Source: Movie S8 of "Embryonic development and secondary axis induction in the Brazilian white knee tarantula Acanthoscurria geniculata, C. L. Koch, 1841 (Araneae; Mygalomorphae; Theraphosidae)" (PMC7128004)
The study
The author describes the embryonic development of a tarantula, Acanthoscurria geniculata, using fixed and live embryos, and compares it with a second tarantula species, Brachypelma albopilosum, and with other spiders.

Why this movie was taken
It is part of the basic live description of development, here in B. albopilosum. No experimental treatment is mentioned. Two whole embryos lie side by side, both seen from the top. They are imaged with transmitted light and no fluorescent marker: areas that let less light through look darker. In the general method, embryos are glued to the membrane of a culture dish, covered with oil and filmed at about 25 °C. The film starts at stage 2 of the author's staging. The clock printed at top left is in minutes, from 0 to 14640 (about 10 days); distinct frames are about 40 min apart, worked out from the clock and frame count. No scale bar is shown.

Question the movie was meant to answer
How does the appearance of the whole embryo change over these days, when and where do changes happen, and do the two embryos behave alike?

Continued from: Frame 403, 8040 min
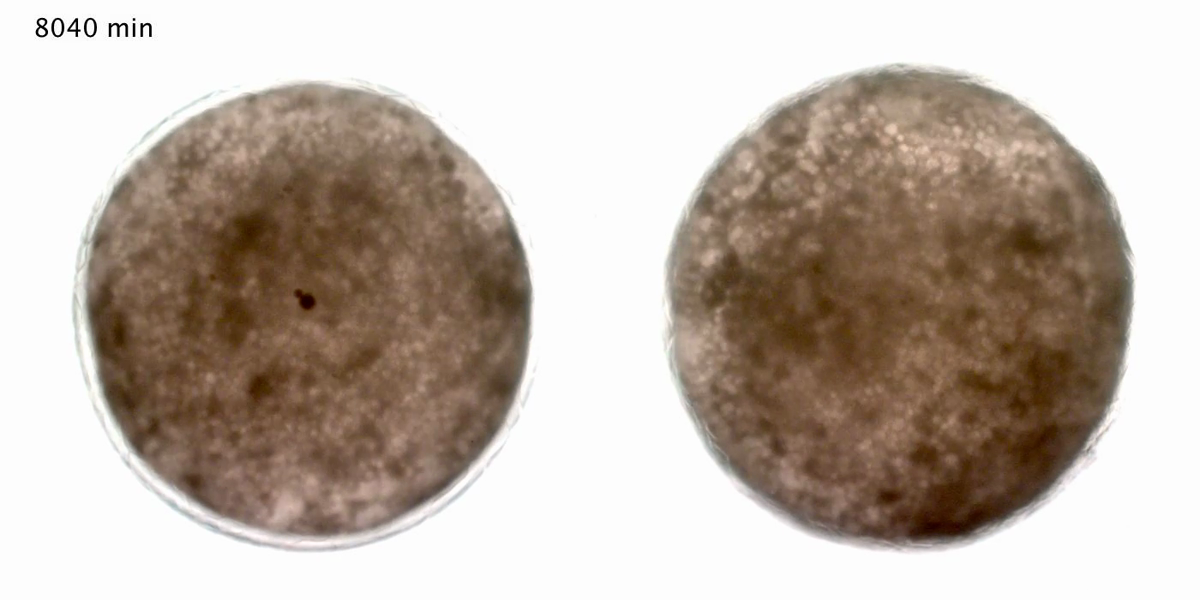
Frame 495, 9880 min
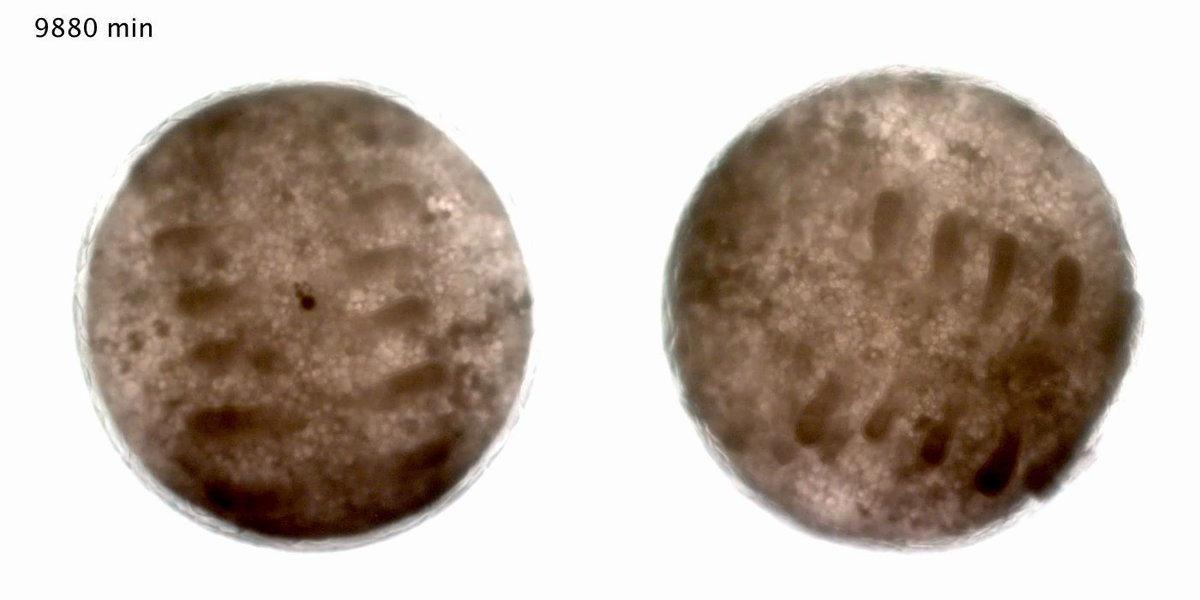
Both embryos are now visibly segmented and are probably forming limb buds. Until about 8960 min central tissue keeps sliding toward the side where the cumulus vanished while the opposite flanks converge, so the germ bands are probably still elongating; the first embryo's pale marginal sector becomes covered by dense tissue as this posterior material arrives.

Matching series of dense bars then appear on either side of a bilateral germ band, presumably successive prosomal segments with chelicerae, pedipalps and walking legs, though I cannot assign each one. The second embryo still leads: dense bars stand out near its margin by 8960 min and two rows are clear by 9280, when the first embryo has only faint bands that sharpen by 9600–9880. The bars become compact, with dense, rounded lateral ends tapering toward the midline, as expected of outgrowing ectoderm filled with mesoderm. One compact dark clump beside the first embryo's row is not part of this pattern: it was already there before segmentation.

Yolk spheres show sharply between the rows, so ventral tissue there is thin or the two halves are separated; lasting separation of the rows is not established. The haze at 8040 therefore probably included the unsegmented germ band. The first embryo's perivitelline gap narrows a little but persists.

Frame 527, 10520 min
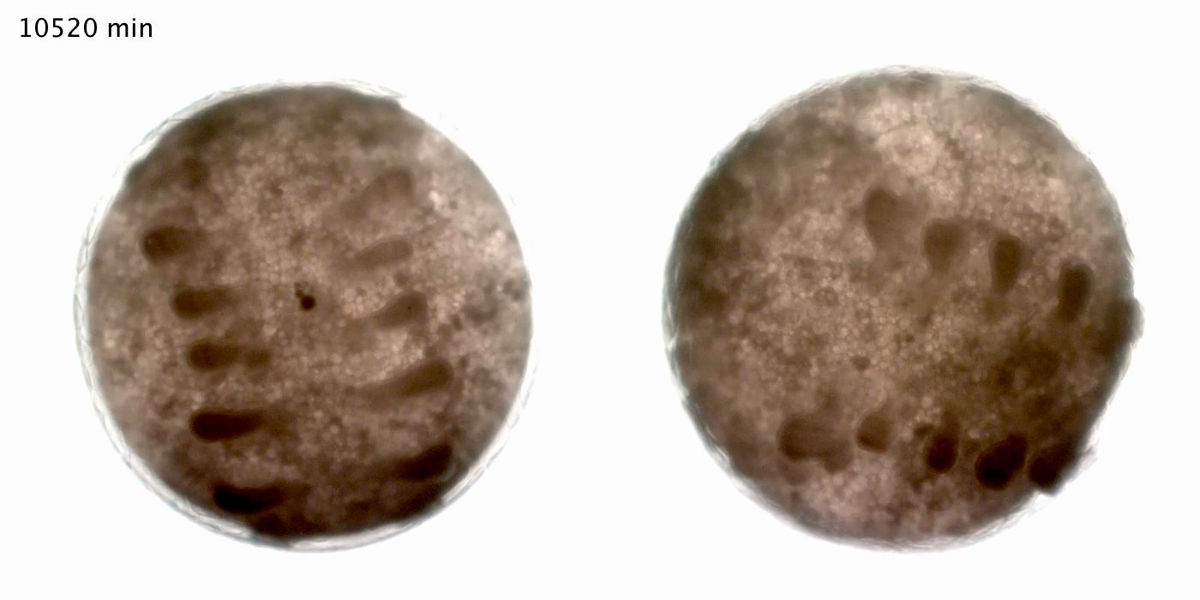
Both embryos are shaping their segmental bars into discrete limb buds, which strengthens the limb-bud reading. In the second embryo the long tapers toward the midline steadily shorten while the outer ends swell, leaving rounded or pear-shaped knobs. The first embryo is still behind: buds of one row become denser and sharper-edged, while those opposite stay long and faint, perhaps because that side is tilted or deeper.

Proliferating ectoderm and mesoderm gathering into each bud would probably produce this local thickening, though no cells are resolved. Thinning of the medial tissue or the buds tipping toward the viewer could contribute.

The yolk-filled gap between the rows widens, most clearly in the second embryo. Outer ends shift only slightly outward, so this owes more to withdrawal of the inner tapers than to whole rows moving apart. Later spider embryos split along the midline during inversion; this could be an early step, but is not proof of it. One broad bud in the second embryo looks two-lobed, possibly because of overlapping tissue.

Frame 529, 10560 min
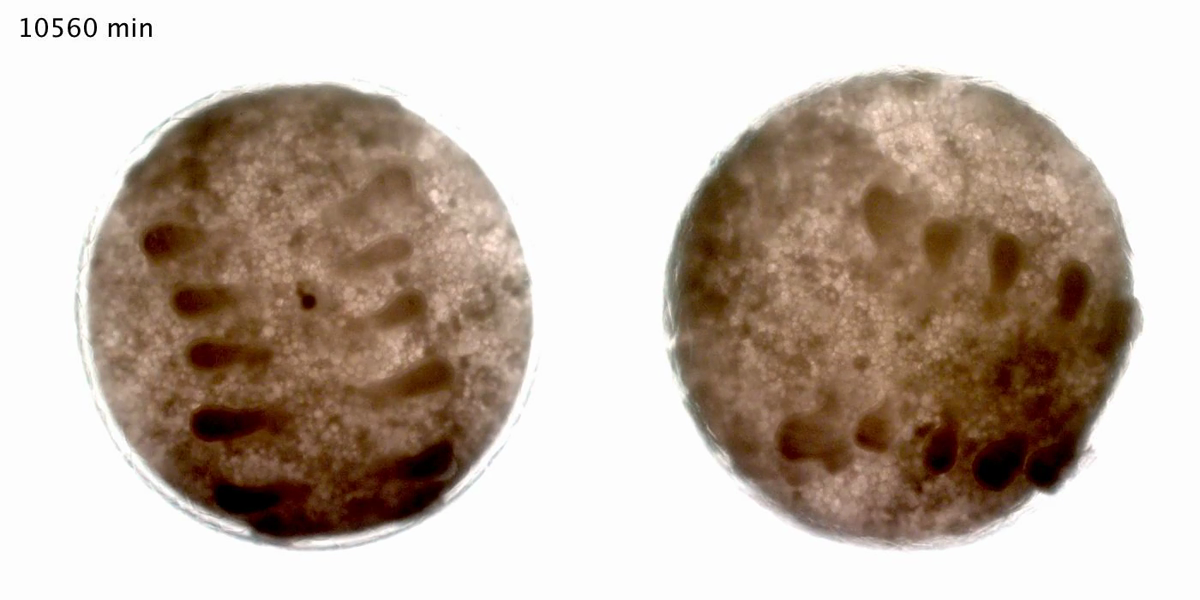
Neither embryo visibly advances its limb buds in these 40 minutes. Dense tissue darkens and yolk brightens together in both eggs, so this is a contrast change rather than a burst of cell gathering in the buds. Each bud keeps its place, spacing and outline. The first embryo's buds still taper toward the midline on both sides, and the second embryo's rounder knobs keep their lead, so the inner tapers withdraw only over hours and the yolk-filled gap between the rows does not measurably widen.

The higher contrast does show that several of the first embryo's buds have a dark core inside a thinner, less opaque rim. This would fit an ectodermal sleeve around a mesodermal filling, as in other spiders' limb buds, but a rounded bud's thinner edge could look the same, and no cells are resolved. The second embryo's broad bud stays two-lobed, without clarifying whether it is one structure or two overlapping ones.

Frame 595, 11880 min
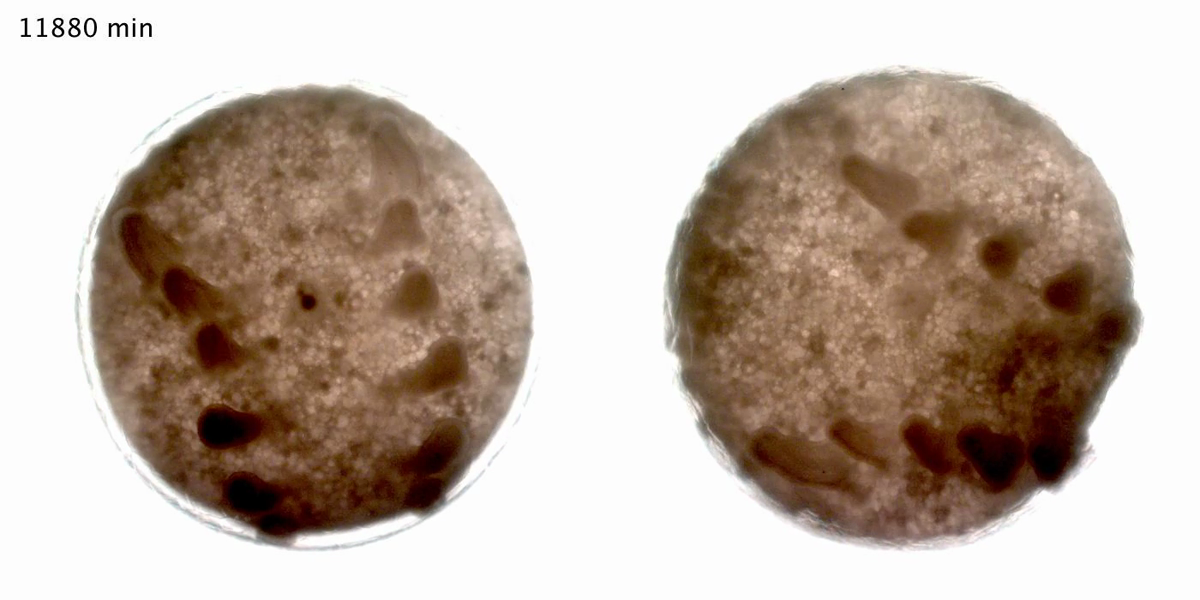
Both embryos are now turning limb buds into elongating limbs. At one end of each row the terminal limbs lengthen most, gradually from about 11000 min, and tilt away from the rest of the row. The others become compact cones or knobs, so growth is uneven along the row, although limbs pointing toward the viewer would look short. That is likely here, because in side views of a related tarantula early limbs stand upright in the fluid above the yolk. In other spiders, Distal-less drives such distal outgrowth; here, proliferation and cell rearrangement probably lengthen an ectodermal tube around mesoderm. Faint lengthwise streaks in the longest limbs might be aligned tissue, but no cells are resolved.

The first embryo's medial tapers keep shortening and paling, so the yolk-filled space between the rows becomes clearer. The isolated dark knot beside one of them was not left behind by it: the same compact clump was there before segmentation and is probably yolk or an old cell cluster. The clearing space strengthens the case for separating germ-band halves, though thin tissue could still bridge them; in a tarantula, the halves are joined by a thin ectodermal sheet, the ventral sulcus [PMC10746769].

The first embryo has largely caught up in limb shape. The second embryo's two-lobed bud becomes one long limb, making two overlapping structures less likely.

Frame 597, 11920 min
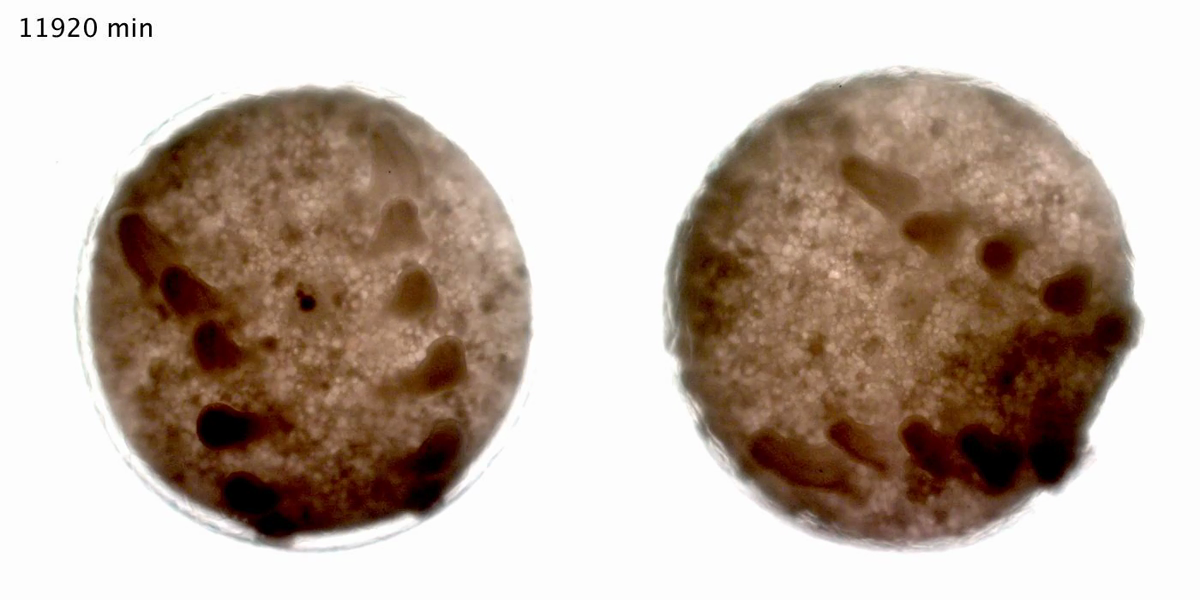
Neither embryo visibly lengthens its limbs in these 40 minutes. Limbs and yolk darken together in both eggs, most strongly where tissue was already dense, so this is an exposure or contrast change rather than new cells gathering in the limbs or between the rows. Every limb keeps its place, tilt and outline, including the long terminal pair in each embryo, which fits outgrowth that becomes measurable only over several hours. The first embryo's medial tapers also stay put, so the separation between the germ-band halves does not measurably advance. The dark knot between its rows does not move either, but as an older clump it is no marker of the germ band's edge.

The stronger contrast shows a thinner rim around a denser core in several of the second embryo's limbs, as seen earlier in the first embryo's buds. Both embryos are therefore probably building limbs the same way, with an ectodermal sleeve around mesoderm, though a rounded limb's thin edge could still look like this and no cell layers are resolved.

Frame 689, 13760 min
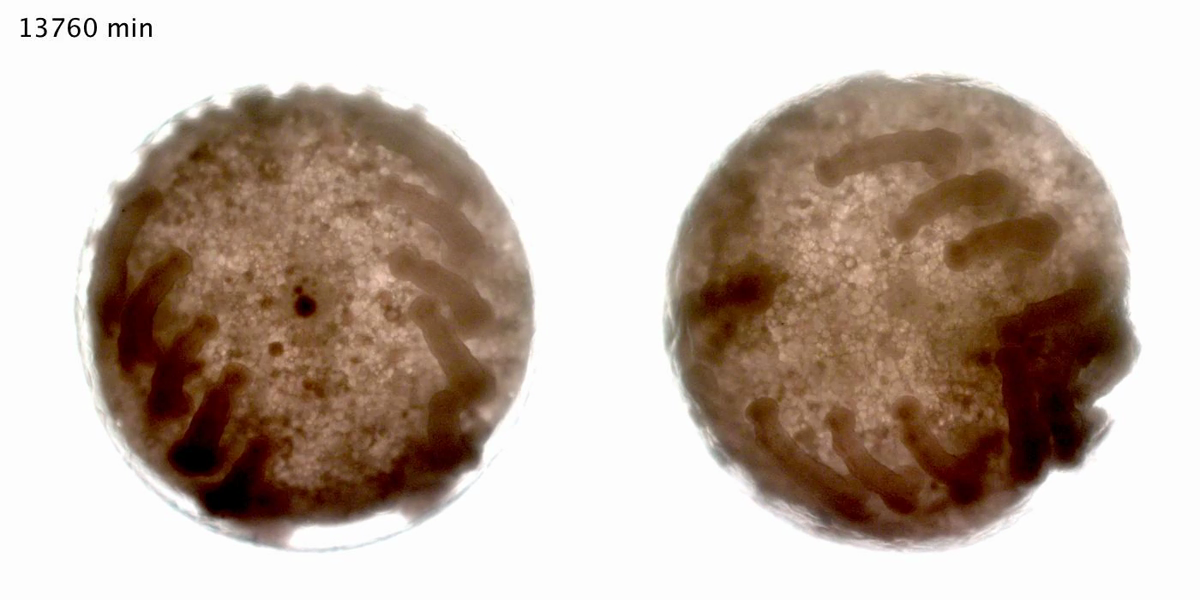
Both embryos are swinging their limbs inward as the two germ-band halves move apart, the strongest sign yet of inversion. In the first embryo the shorter limbs pass through a rounded, probably end-on stage at about 12160–12400 min; their tips then extend along the row, away from the end where the rows converge, and lean over the yolk while the dense bases stay near the flank or shift farther outward. In the second embryo, which starts somewhat ahead, the longest limb shows this most clearly: its base moves outward by about an eighth of the embryo's diameter while its tip stays over the yolk. The medial tapers do not travel outward with the bases but fade where they lie, leaving patchy remnants, so they were probably ventral segmental tissue thinning as the halves part. After about 13120 min, change is mostly slower lengthening.

In other spiders, inversion moves the halves dorsally around the yolk, eventually enclosing it. Limbs become slender and gently curved, with slightly knobbed tips, perhaps early joint formation.

Limbs crowd where the rows converge, probably the head end, since the longest limbs lie opposite. There, in the second embryo, scattered dark material at the margin condenses into one dense mass and moves inward over the yolk from about 12680 min, probably the posterior end. The second embryo's deepening notch at the head end may be real folding, exaggerated by masking. Scallops on the first embryo's posterior margin could be opisthosomal segments in profile.

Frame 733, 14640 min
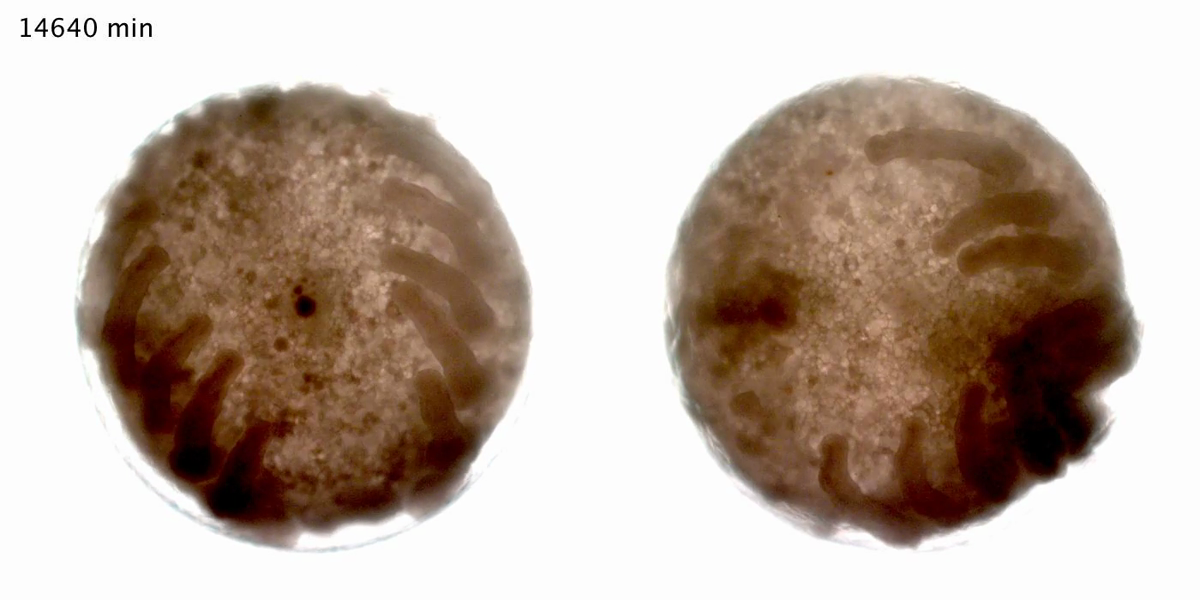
The second embryo is probably drawing its limb-bearing segments together toward the head, as inversion continues. One limb row slides that way while its limbs turn more upright, gradually at first and most clearly between 14320 and 14480 min. In the opposite row, the terminal limbs shift furthest, so spacing tightens. The central yolk and dense posterior tissue move much less, which argues against simple whole-egg rotation, though a partial roll of the embryo over its yolk could contribute. Small dark knobs behind the moving row could be opisthosomal tissue coming into view.

The first embryo changes more slowly. One row's tips extend farther over the yolk, while the terminal limbs opposite slip toward the flank, consistent with continued limb growth and separation of the germ-band halves.

At the film's end both embryos still have a broad expanse of yolk between their rows, so ventral closure is not seen. They share one sequence, differing in orientation and modestly in timing.

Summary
A tarantula embryo builds its body as a thin cell layer over a large yolk store, so moving tissue shows up as changes in opacity. Until about 3280 min both embryos divide their surface into ever smaller, more regular units, probably the blastoderm, without a visible axis. From about 3440 min in the second embryo and 3760 min in the first, cells probably converge on a few foci, which resolve into one dominant primary thickening by about 5120 min. A compact body, very probably the cumulus, then leaves this centre for the margin (about 5040–6760 min) and breaks radial symmetry, while a haze spreads outward from the thickening, probably gastrulating cells. In other spiders the cumulus secretes BMP and organizes the dorsoventral axis [PMC5574703]. It fades as a pale sector, probably the dorsal field, opens (6200–8040 min). Central tissue then slides toward that side while the opposite flanks converge (7440–8960 min), as expected of germ-band extension. Paired segmental bars appear by 8960–9880 min, become limb buds by about 10520 min and lengthen by 11880 min. From about 12000 min, limb bases move outward and tips lean inward, consistent with inversion. Broad yolk still separates the limb rows at 14640 min, so ventral closure is not reached.

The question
The movie answers it clearly for sequence and approximate timing, but only partly for cellular events. Both embryos share one order: dividing surface units (0–3280 min), gathering (3440–5120), cumulus migration and fading with spreading of cells (5040–7120), dorsal opening and germ-band extension (6200–8960), segmental bars (8960–9880), limb buds (10520–10560), elongated limbs (11880) and probable inversion (12000–14640). They behave alike, although the second leads by a few hours at most steps, about five at gathering, and the first largely catches up in limb shape by 11880. Aggregate layout and limb-row orientation differ, partly because of viewing angle. Forty-minute comparisons show little change; development appears over hours. Surface units can be seen to multiply, but nuclei are not certain, later cells are not resolved and no gene activity is visible. Two eggs cannot define normal variation.

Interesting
1. Several dense foci precede a single centre: the first embryo's two foci fuse by 4400 min, while the second's smaller aggregate fades. The surface pattern converges on the first embryo's foci by up to a tenth of its diameter, so material really moves in. Competing centres might be merged or suppressed before the axis is fixed. Nuclear labelling with germ-disc and cumulus gene staining at 3500–5000 min would test this.

2. The probable cumulus trails a stalk or tail, and the second embryo's fades from about 5960 min, well short of the margin seen from above, while the first's slows, speeds up again and reaches the margin. The stalk could be following cells or displaced yolk, and cumulus fading might time dorsal-field opening. I am confident of the order, not of causation. Live nuclear tracking, phospho-Mad staining and cumulus ablation would test it.

3. A yolk-filled gap lies between the limb rows by 10520 min, before limb bases move outward and tips lean in. Separation of the halves may begin well before overt inversion. This is moderately likely, but in a tarantula the splitting halves are joined by a thin ectodermal sheet, the ventral sulcus [PMC10746769], which this light would not show. Sections, or membrane and nuclear staining across the midline, would show it.

